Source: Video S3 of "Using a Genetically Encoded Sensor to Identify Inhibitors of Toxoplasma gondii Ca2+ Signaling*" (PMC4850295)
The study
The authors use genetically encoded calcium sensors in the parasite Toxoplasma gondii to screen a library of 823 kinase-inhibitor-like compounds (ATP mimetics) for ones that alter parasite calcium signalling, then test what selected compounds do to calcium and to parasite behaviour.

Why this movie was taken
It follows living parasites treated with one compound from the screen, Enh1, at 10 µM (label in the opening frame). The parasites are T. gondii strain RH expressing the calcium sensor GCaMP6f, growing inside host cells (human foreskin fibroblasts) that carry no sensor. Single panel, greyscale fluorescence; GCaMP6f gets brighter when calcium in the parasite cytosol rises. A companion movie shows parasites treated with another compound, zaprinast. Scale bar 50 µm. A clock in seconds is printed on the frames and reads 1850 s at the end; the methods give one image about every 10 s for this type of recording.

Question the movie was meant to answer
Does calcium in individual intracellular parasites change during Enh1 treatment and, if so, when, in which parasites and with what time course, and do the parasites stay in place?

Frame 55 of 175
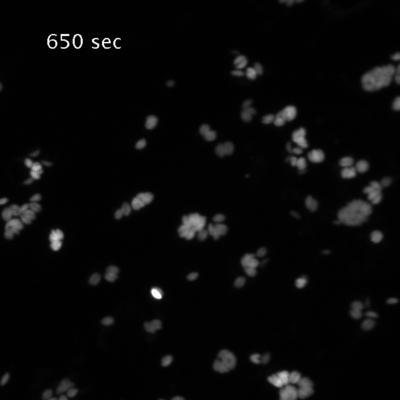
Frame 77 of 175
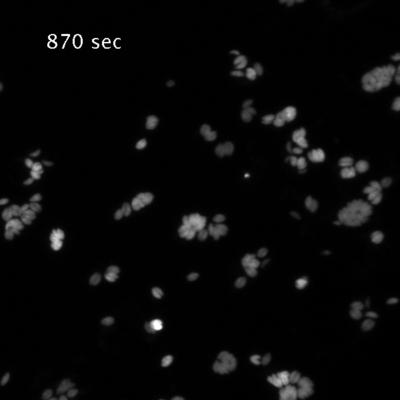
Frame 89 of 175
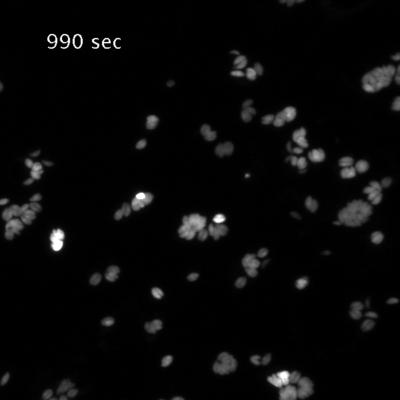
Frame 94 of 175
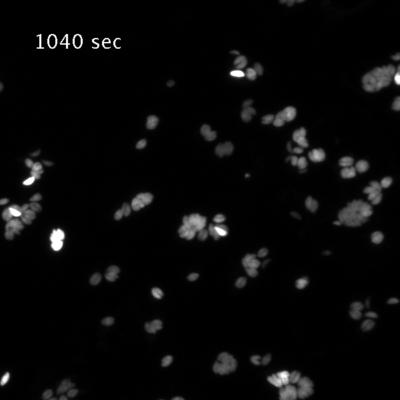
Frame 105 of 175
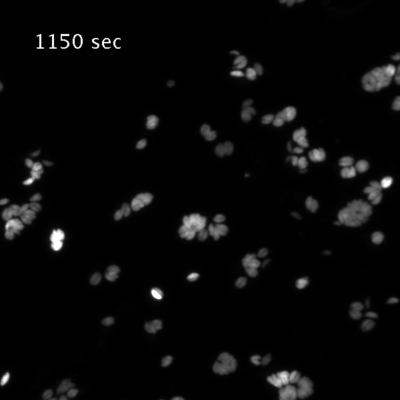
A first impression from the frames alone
Successive calcium rises in the same parasite tend to last longer. Seen: the slender parasite fires near 630, 1130 and 1590 s. The first rise is close to baseline by about 750 s. The second is still bright at 1250 s and lower at 1290 s. The third is still clearly raised at 1800 s, so the durations are roughly 100, 150 and over 200 s, and the last onset is also more gradual. The upper member of the upper-left vacuole gives pulses of about 10 s at 670 and 750 s, but its rise at 1460 s is still bright at 1560 s. The cell above the small rosette is high for about 100 s from 890 s, then from 1290 s to beyond 1460 s. Counterexamples exist: one small-rosette cell gives weaker, shorter repeats (1540, 1610, 1700 s), and the upper-left member's 1720 s pulse is modest. Inference: clearance may weaken, or release/entry may persist longer, as drug exposure or repeated firing accumulates within a cell. The notes treat duration as a difference between cells, not as a within-cell trend.

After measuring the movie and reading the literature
Repeat calcium pulses show no clear lengthening
Under the drug Enh1 a few parasites have calcium rises that last longer each time, but across 48 repeat-firing parasites in one movie the later rise was longer in 31 pairs and shorter in 25, so no general lengthening is detected.

The test that would tie duration to drug exposure, a vehicle or delayed-addition recording, is not available. What can be tested is whether, within this one Enh1 movie, later calcium rises in the same parasite last longer. Overall that was not detected.

The individual descriptions are largely right. The slender parasite has large rises at 630, 1130 and 1590 s lasting 150, 160 and at least 270 s, the last slower and dimmer, with a small extra pulse at 960 s that was not listed. The upper-left member goes from 10 s flashes to a 180 s plateau, and the cell above the small rosette from 180 to 240 s. The cell above the left group never returned to baseline between its plateaus, so it is not a clean pair.

I detected events across the field and assigned each to the parasite whose footprint brightened. Of 113 responding parasites, 48 repeated, giving 73 consecutive pairs: 31 longer, 25 shorter, 14 equal, 3 ambiguous (p=0.50, median ratio 1.00). One vote per cell gives 21 up, 16 down, 11 tied. Without three named cells the count is 26 to 24. Only 2 of 17 cells with three or more events lengthen throughout. Shuffling event order gives p=0.36. After a rise of 100 s or more the next was shorter in 10 of 13 resolvable pairs, and image strips confirm several long-then-short cells.

Several measurements go the other way. All twelve threshold settings lean to longer (p=0.09-0.61), and a first-against-last comparison reached p=0.03 in one. The count is 15 to 7 at a high bleach-corrected threshold (p=0.13) and 17 to 8 where late truncation matters least (p=0.11). Sustained events alone give only 11 pairs, too few to decide. The test had 99% power for doubling per event but 64% for 1.5-fold. A mild or subset effect therefore remains possible.

The proposed cause, weakening clearance or longer release, is untested. Its nearest readout, fall time, did not lengthen with order (11 longer, 9 shorter) or time, though late slow falls are cut off. Clipping hides true peaks; drift is negligible. The zaprinast movies cannot help, because those parasites leave.

The source paper reports repeated fluxes of similar magnitude and plots single-parasite kymographs in Fig. 6B, some with flashes before a sustained rise. Figures 4, 5 and 7 and the supplement do not address order. In what I read, neither this paper nor the others opened tests duration against order. What remains is a largely negative count: the reader's examples appear to be a selected part of a wide scatter.

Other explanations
(1) Weakening clearance or more persistent release/entry with exposure or repeated firing. Mechanism untested: no store, pump or vehicle data. For: the slender cell's slower, longer third rise and raised trough; the lean to longer in all settings. Against: decay time does not lengthen with order (11:9) or time, though late slow decays are truncated; peaks fall as often as rise (32 down, 28 up); no correlation with absolute time (rho -0.22 to +0.04). About 10%. (2) Brief flashes tend to precede sustained plateaus, giving apparent lengthening. For: upper-left member (10, 10, 40, 180 s), cells at (y,x) (278,109) and (233,60), and several Fig. 6B rows where flashes precede a sustained rise, by eye. Against: flashes also follow plateaus (10 of 13, above), and the overall order test is null. About 25% as a partial contributor, not exclusive. (3) Saturation or bleaching. The slender cell's pattern is visible in unclipped parts, and F/F0 correction leaves the result non-significant; clipping hides true peaks. About 5%. (4) Neighbour light: possible in crowded vacuoles, not for the slender cell, whose neighbour is resolved and dim. About 5%.

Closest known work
PMC4850295 (source, opened) is the nearest: same movie; reports repeated fluxes of similar magnitude and plots kymographs; no order test in the parts read. What is left is only a largely negative count of duration by order. PMC12611264 (opened, search terms): cites oscillations in tachyzoites and studies ER/SERCA; no Enh1 match and no duration-by-order test seen. PMC5349149 (opened, search terms): GCaMP6s in intracellular tachyzoites, no successive-pulse analysis seen. PMC10653799 (opened, search terms): mentions surges and oscillations only. PMC9624417 (opened, no match). PMC3391199 (not opened): spontaneous oscillation in Plasmodium.

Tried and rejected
First loose event list (548 proposals) replaced by footprint-attributed events. Large-events-only subset: 9 longer to 5-6 shorter, p=0.42-0.61. Absolute-time, amplitude-order and decay-order tests: null. Truncation-restricted subsets: 25:17, 20:14, 17:8 (p=0.28, 0.39, 0.11); sustained events only 13:8 and 6:4; return to baseline required 25:19, p=0.45. All lean to longer, none significant. The single p=0.03 (first-last) not kept, as one of 12 settings. Fig. 6B not digitised (file not in the sandbox). Zaprinast movies not usable as duration controls because parasites egress.

